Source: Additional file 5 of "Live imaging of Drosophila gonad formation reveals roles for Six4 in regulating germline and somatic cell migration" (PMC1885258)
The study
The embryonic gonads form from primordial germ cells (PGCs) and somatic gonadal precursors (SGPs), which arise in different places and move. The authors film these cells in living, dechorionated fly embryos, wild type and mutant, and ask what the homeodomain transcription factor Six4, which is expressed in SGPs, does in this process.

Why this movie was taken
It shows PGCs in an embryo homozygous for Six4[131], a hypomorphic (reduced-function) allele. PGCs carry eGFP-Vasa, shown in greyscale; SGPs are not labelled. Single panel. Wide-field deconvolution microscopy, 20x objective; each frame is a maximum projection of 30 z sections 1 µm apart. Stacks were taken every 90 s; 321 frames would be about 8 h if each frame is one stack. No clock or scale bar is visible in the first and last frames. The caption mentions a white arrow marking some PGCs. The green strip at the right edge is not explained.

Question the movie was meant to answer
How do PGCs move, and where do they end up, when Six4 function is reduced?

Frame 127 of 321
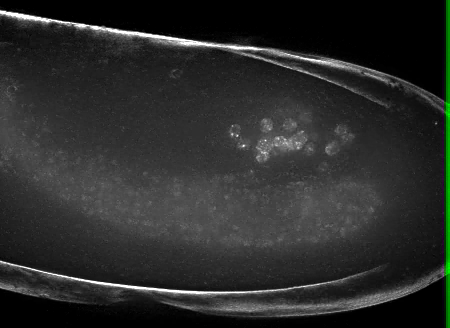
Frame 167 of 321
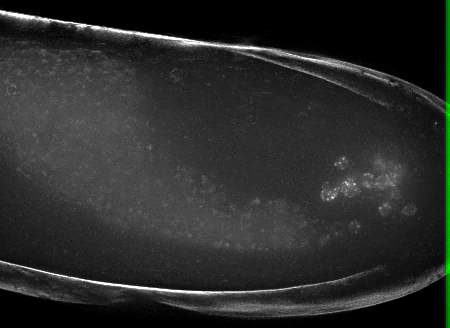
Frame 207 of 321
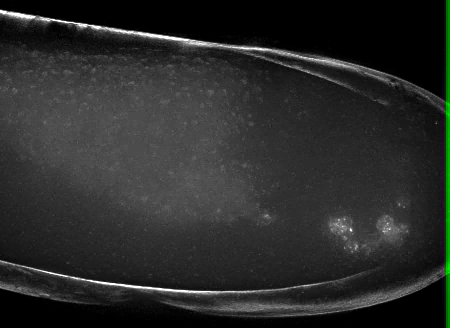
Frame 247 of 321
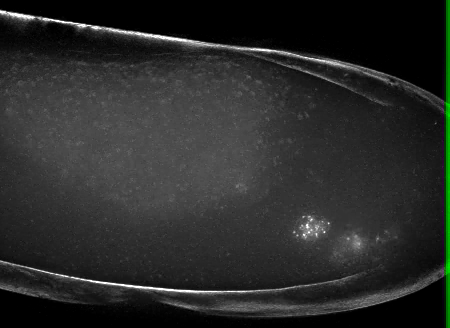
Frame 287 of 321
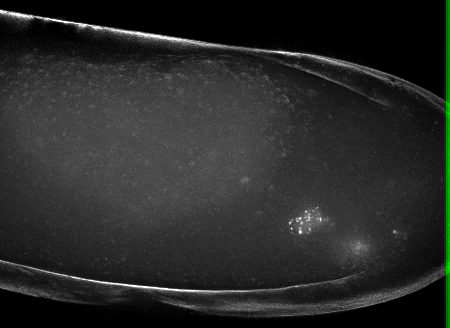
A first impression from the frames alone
One continuous PGC band breaks at a single place and each part rounds up on its own, so compaction survives while joining fails. Seen: most PGCs form one arc by frame 147. A gap opens by frame 174, the rear part becomes round by about frame 194, and the dim bridge between the parts is gone by about frame 220. The parts never rejoin. Known: SGPs arise as separate parasegmental clusters that must join, and they then ensheathe PGCs. Inference: reduced Six4 may affect joining of SGP clusters, or their resistance to tissue stretch, more than local compaction. Both processes are often grouped as coalescence. The break occurs while the band turns the posterior tip, so bending or stretch may trigger it.

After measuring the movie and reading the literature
A germ-cell chain splits into two clumps
In one fly embryo with weak Six4, germ cells that look like a single chain separate near the tail into two groups that never rejoin, and only the nearer group forms a clear compact ball, a defect the authors already describe.

The needed tests that could not be made come first. The movie is a projection without labelled somatic cells, and no second mutant germ-cell film exists, so depth, cause and frequency are untested. An attempt to trace cells back to the chain mostly failed: 2 of 9 points passed, one of them a rear-clump cell leading into the chain.

Seen, in one embryo: germ cells that form a single chain in projection until about frame 170 are two bodies from about 174, securely so from 200-220, and never rejoin. At low thresholds the parts still touch at 176, 194 and 216, so the early break is not clean.

The first report needs three corrections. The faint bridge near frame 210 looks like separate germ cells arriving from below; one seems to join the near clump. Lasting rounding is convincing in 1 of 2 parts only: the near clump rounds, then becomes oblong; the rear clump is round in a few frames, then irregular, blurred and fading. And the centres stay 40-48 px apart from 175 to 260, so nothing measured suggests that stretch pulls the chain apart.

The wild type is a caution. Its young gonad has two lobes at similar spacing, which count as two objects in 40% of frames at 170-200, but the valley fills and one ball forms. What differs is failure to close, in one embryo against one.

Cause is inference. In the mutant somatic film one cluster stays apart from a ring, unlike the three films without Six4 mutation. The gap could sit at the border of unjoined somatic clusters. Equally, the rear cells may be left behind because mutant SGPs lack Hmgcr, the authors' view of this embryo. The rear clump was already blurrier at the split, so a contribution from the far side is possible.

The source paper has the result. Figure 3C shows this embryo connected at 240 min and the two clumps arrowed from 300 min. The text reports 9 of 10 mutants without a unified gonad, compaction of isolated clusters in some, and concludes that joining and compaction are separable. Elsewhere, ena mutants have split gonads, and fusion and compaction defects are defined as two classes in lola and rib mutants. What is left is the timing of the separation in one embryo, a small addition.

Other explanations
(a) Rear clump is, or includes, the opposite-side gonad: about 0.15. For: at the split it is already much blurrier than the near part (sharpness 0.15-0.18 against 0.26-0.29, frames 174-190 except 0.21 near at 186), and it dims later; depth is lost in the projection. Against: 1 valid track leads from it to the visible chain, and at 194-226 sharpness is near-equal (0.23-0.27 against 0.24-0.29). (b) Tearing by bending or stretch as main cause: about 0.1. For: the gap opens at the posterior turn. Against: anchor-free centroids are 40-46 px apart at 175-200 and 46-48 at 205-260, rising to 62 only by 321, so there is no lengthening while the gap deepens; 1 wild type makes the same turn without a lasting gap. Force was not measured. (c) Normal variation: about 0.1. For: wild type at 148-192 has two lobes, mostly 36-48 px apart, valley 0.30-0.66, two objects in 40% of frames at 170-200 (k=20), and a lone trailing PGC gives valleys near 0 at 116-132. Against: these fill, to 0.69-0.82 by 200-220 and 1.0 by 240. Only 1 against 1. (d) Focus or display artefact: excluded as the source of the gap, but limits rear-clump shape and area.

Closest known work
Nearest: PMC1885258 (opened, source): same embryo, same two clumps, and compaction without joining shown with labelled SGPs. Left as new: only the time course of the PGC separation in this embryo. PMC3530444 (passages opened): ena mutants, SGP clusters with PGCs fail or are slow to adhere, gonads later elongated or split; there joining and compaction both suffer. PMC5127561 (passages opened): lola and rib mutants, SGP cluster fusion and gonad compaction defined as two defect classes. PMC12752509 and PMC12264712 seen in searches only, not opened.

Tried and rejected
Template tracking 180 to 152: 7 of 9 points failed the round trip; treated as weak. Component thresholds: k=12-15 include haze and strays; k=25-30 lose the dim rear clump late (71% and 29% of frames after 240 show two objects), so k=20 is reported with the failures. Principal-axis valley: wild type 116-136 reflects a trailing PGC or low signal; mutant frame 300 (0.88) fails because only the near clump was kept. The earlier claim of constant centre spacing used hand-placed anchors; replaced by segmented centroids. A check gave no output and was replaced by a check.

